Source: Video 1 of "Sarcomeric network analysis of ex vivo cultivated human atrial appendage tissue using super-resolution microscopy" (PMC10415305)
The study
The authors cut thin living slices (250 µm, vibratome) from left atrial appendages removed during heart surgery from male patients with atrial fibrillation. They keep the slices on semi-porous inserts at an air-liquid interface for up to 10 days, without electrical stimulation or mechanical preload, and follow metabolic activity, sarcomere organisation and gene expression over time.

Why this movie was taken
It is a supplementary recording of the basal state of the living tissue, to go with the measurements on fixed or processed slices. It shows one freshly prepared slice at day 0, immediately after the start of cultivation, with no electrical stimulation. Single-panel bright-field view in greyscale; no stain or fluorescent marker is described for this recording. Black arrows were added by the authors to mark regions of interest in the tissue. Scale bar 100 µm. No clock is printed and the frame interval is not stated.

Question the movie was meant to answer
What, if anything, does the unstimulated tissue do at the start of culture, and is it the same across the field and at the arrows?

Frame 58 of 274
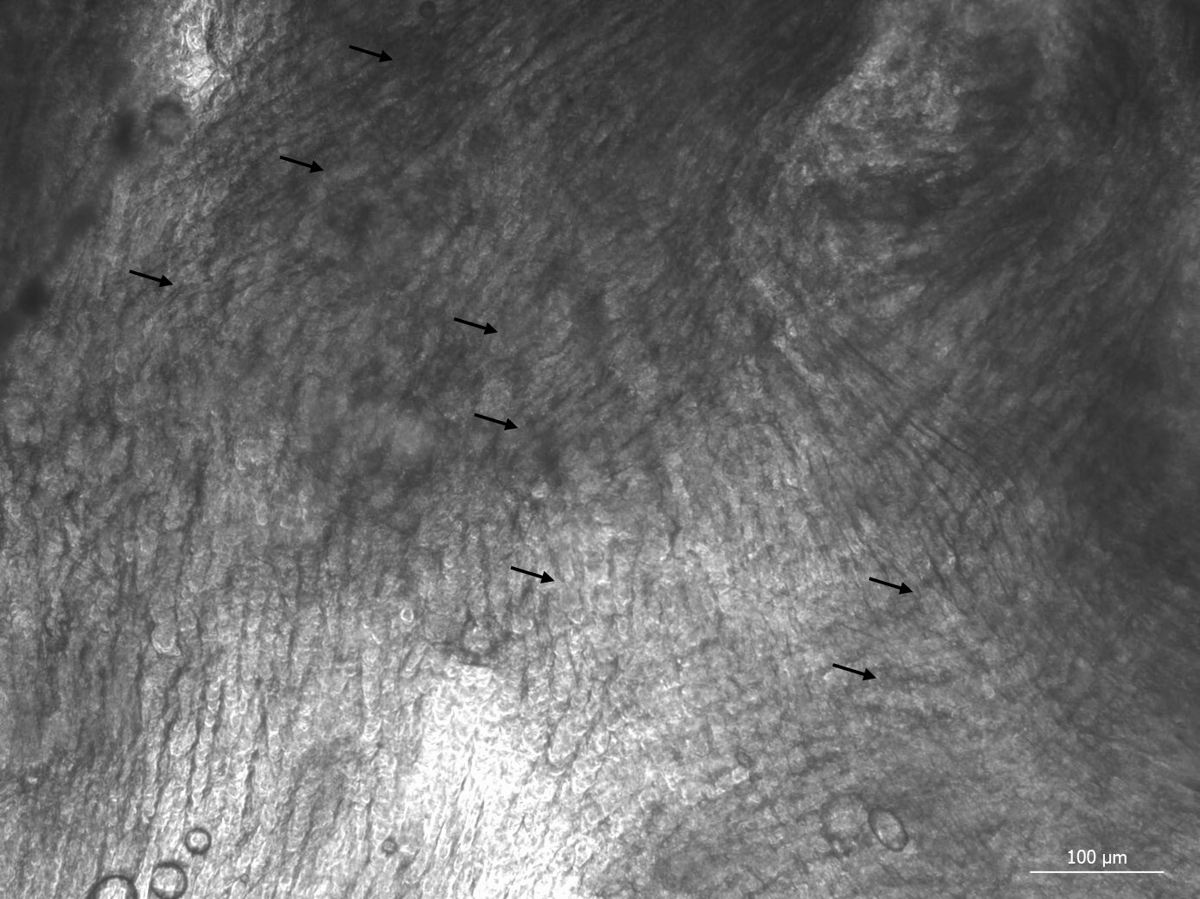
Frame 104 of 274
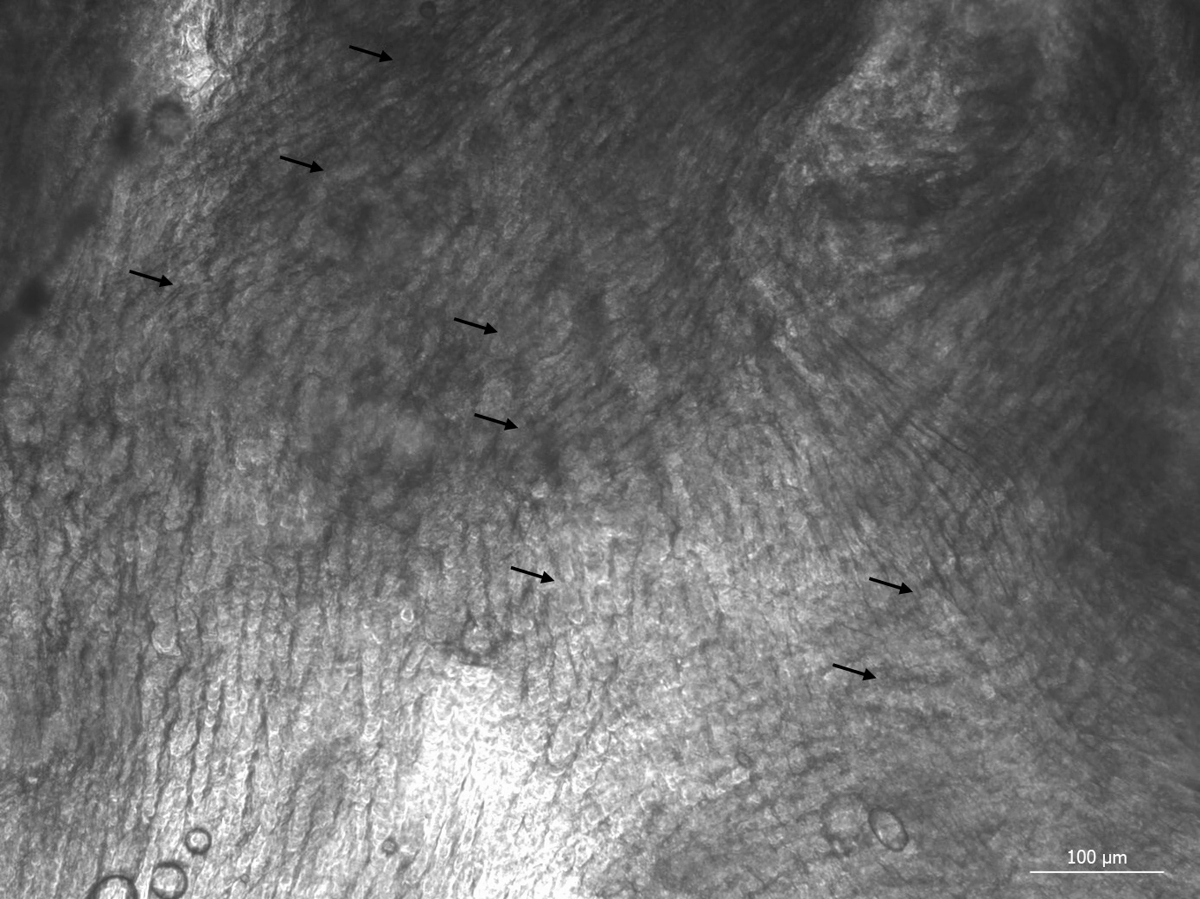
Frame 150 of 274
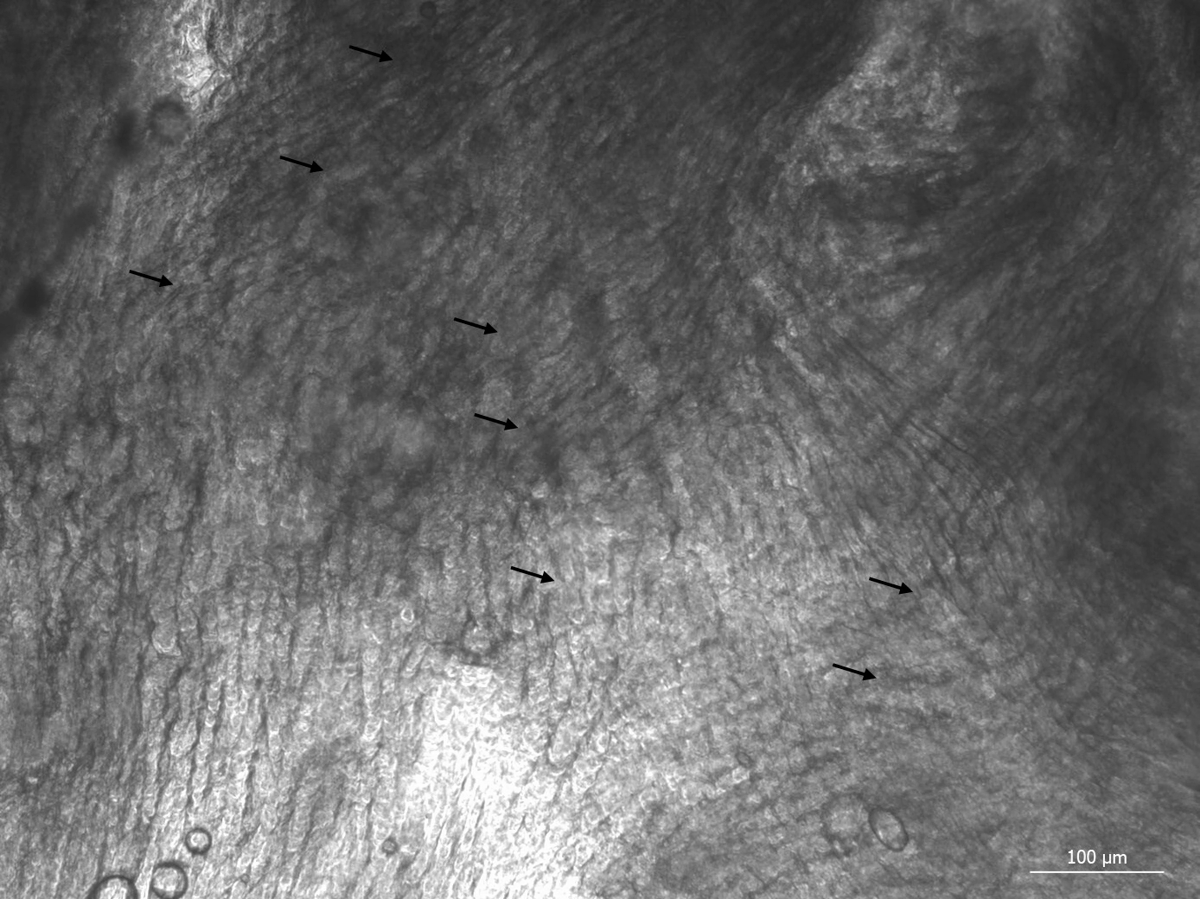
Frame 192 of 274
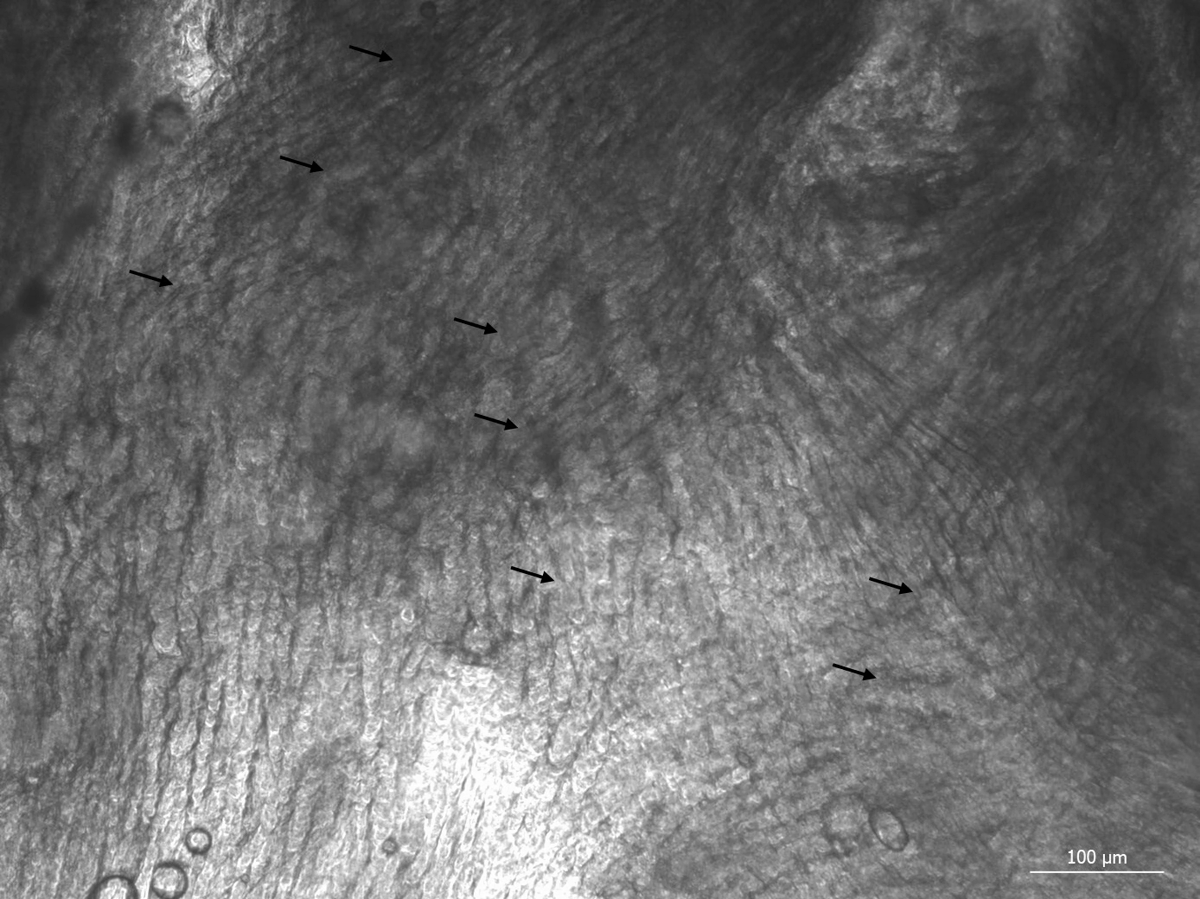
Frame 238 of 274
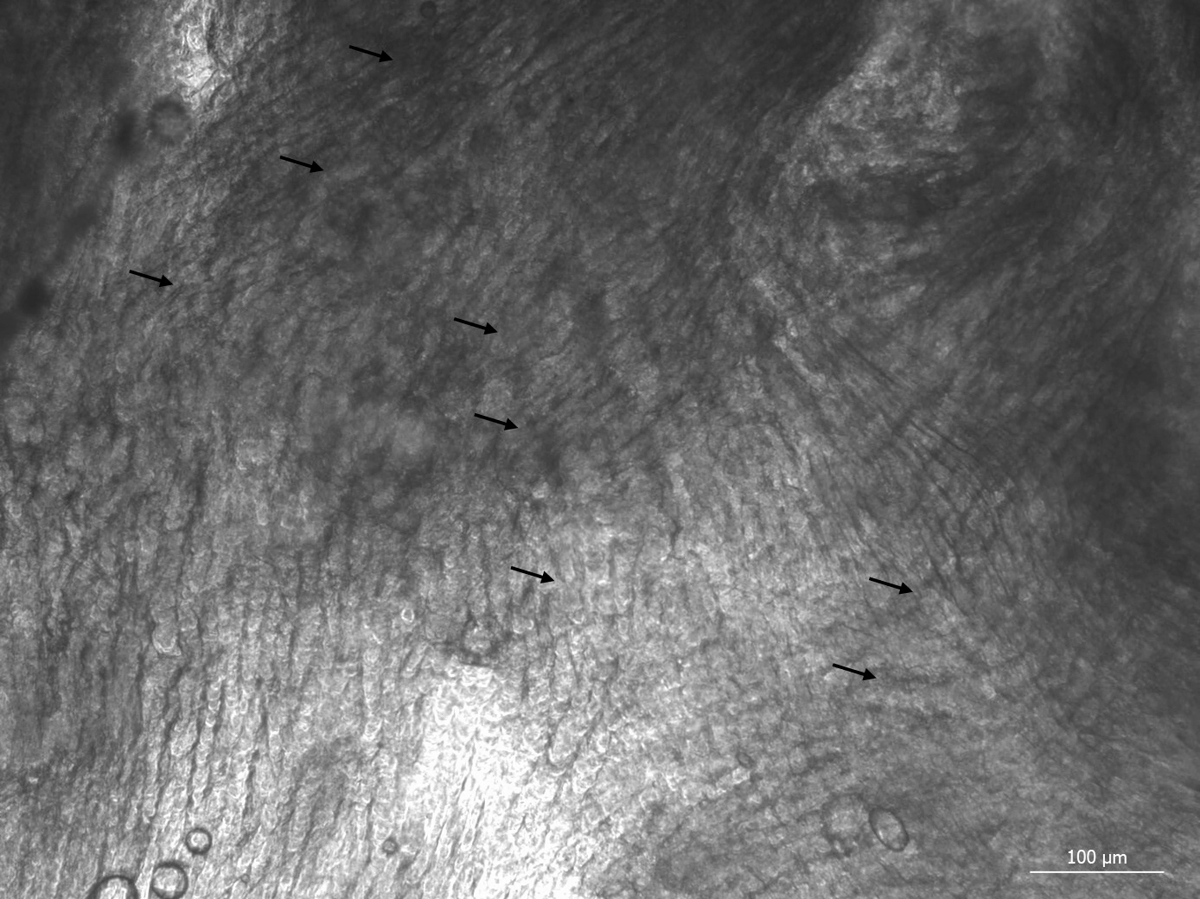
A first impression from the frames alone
Repeated waves of contraction cross about 40 µm of the strand and stop. Tracking in the notes shows a band of altered contrast moving about 5 to 6 µm per frame toward the third arrow. It crosses some 40 µm, stops and recurs. A propagated action potential should activate a whole myocyte almost at once, so a slow front that ends within about one cell length fits an intracellular calcium wave seen through sarcomere shortening. Speed times cycle length is about 50 µm, which needs no clock and is close to the value calculated in the summary for agonal waves in injured rat myocytes (PMC9842683). Calcium waves generally travel at the order of 100 µm/s. If these are such waves, the frame rate would be roughly 10 to 20 per second and the strand would cycle about once or twice a second, but this is inference because the interval is not given. A passive tug along the strand remains possible. The background mentions no wave. The front is not visible by eye in the contact sheets.

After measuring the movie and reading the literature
Repeating wave in one heart-muscle stretch
In one freshly cut, unpaced slice of human atrium, one roughly 45-50 µm stretch of a muscle strand shows a ripple that ran the same way in 11 of 12 tested cycles, a motion that could be a calcium wave inside a muscle cell, although no calcium was recorded.

A freshly cut left atrial slice that is not paced is expected to lie still or to twitch as connected muscle. The authors report contracting regions and call this spontaneous electrical activity. The first reader claimed something finer: a contraction wave that repeatedly crosses part of one strand toward the third arrow and stops.

What would prove the cause is missing. There is no calcium signal, no cell outline, no frame rate and no drug, and a clean shortening front could not be resolved because the motion is a fraction of a pixel.

The travelling pattern itself is real. In one stretch near the second arrow the contrast forms sloping stripes. In frames 104-192 its phase moves toward the third arrow at 5.4 µm per frame, with a 40 µm wavelength and a 7.4-frame period. Taken one cycle at a time, 11 of 12 run that way, while the best of 150 other active places managed 4. Simulated standing motion and two pulling ends did not reproduce the gradient; a travelling displacement did. The same direction appears more weakly in frames 1-80 and 193-225.

It is also rare. Of nine windows along the strand only this one travels at such a gradient, and one other leans weakly the same way. Stretches of the strand differ in rhythm, from 0.085 to 0.136 cycles per frame, which argues against one conducted beat; but 0.085 is shared over a long part, and 0.13-0.14 recurs at both ends, so these are not fully private rhythms. 

The other movies do not settle whether it repeats. Nothing travelled among 435 tiles on day 3, but injected waves as small as 0.3 px were missed there in 12 of 12 tries. On day 5, 8 of 214 tiles scored weakly, and the test failed on every injected wave; the best tile showed no clear stripes.

Calcium waves in an overloaded or injured myocyte remain the simplest reading, at 0.6. Injured rat myocytes show asynchronous waves of fixed direction that stay inside the cell. Speed over frequency, which needs no clock, is 40 µm here and about 54 µm there, compatible but a loose test; the reader's 50 µm was too high. Sarcomere auto-oscillation would look alike, and delayed dragging by several neighbours was not simulated.

So the observation is confirmed for one stretch in one slice, the mechanism is inferred, and the kind of event is known. All five figures and the supplement were opened and none shows it. Calcium imaging with ryanodine-receptor and sodium-channel block would decide.

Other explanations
1. Sarcomere auto-oscillation (SPOC) with travelling waves at steady calcium in a leaky cell: 0.15. It makes metachronal travelling waves, and human cardiac myofibrils oscillate near heart rate. Against: needs leak or intermediate activation, untested. Bright field cannot separate it from calcium waves.
2. Passive tug or delayed viscoelastic dragging: 0.13. For: a 0.085 cycles/frame motion is shared along much of the strand, and the displacement has a phase step. Against: two-source simulations gave k of at most 0.049 against 0.119. Three or more sources and delayed dragging were not simulated.
3. Slow electrical conduction: 0.07. Against: neighbouring windows are not all entrained, conduction is normally far faster (established knowledge). For: 0.12-0.14 cycles/frame recurs at both ends of the strand and in other regions. No clock.
4. Compression, focus or noise: under 0.05. Against: 400 null windows and standing-motion simulation.

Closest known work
Nearest: PMC9842683 (opened): saponin-injured perfused rat hearts, asynchronous high-frequency calcium waves with oscillatory contraction, fixed direction, confined to each myocyte. Same pattern; left as new is only one dye-free instance in an undrugged human left atrial slice, with calcium not shown.
PMC6062622 (opened): rat trabeculae with isoproterenol and caffeine, asynchronous calcium waves that later synchronise. Differs: drugs, pacing, calcium dye.
PMC7532212 (opened): SPOC travelling waves in skinned muscle, the mechanical rival.
PMC9985600 (opened): human atrial slices, some contracting spontaneously before pacing; passages found describe no waves inside a strand.
PMC9313410 (listing only): spontaneous calcium release in isolated human atrial myocytes.

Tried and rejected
Frame-difference kymographs along the strand were too noisy to show fronts. Axial displacement and strain gave no clean front. The half-phase map showed no clear gradient. A first whole-field survey ended without output and was rerun; it scored the reported patch at only 0.24, because its coarse grid and wide band are insensitive. I withdraw my earlier use of S2 as a contrast: its survey misses 0.3 px waves, and its strand has strong second rhythms at 0.12-0.15 beside the 0.102-0.105 peak, which is strongest at 9 of 10 points. Four searches found no direct match in human atrial tissue.

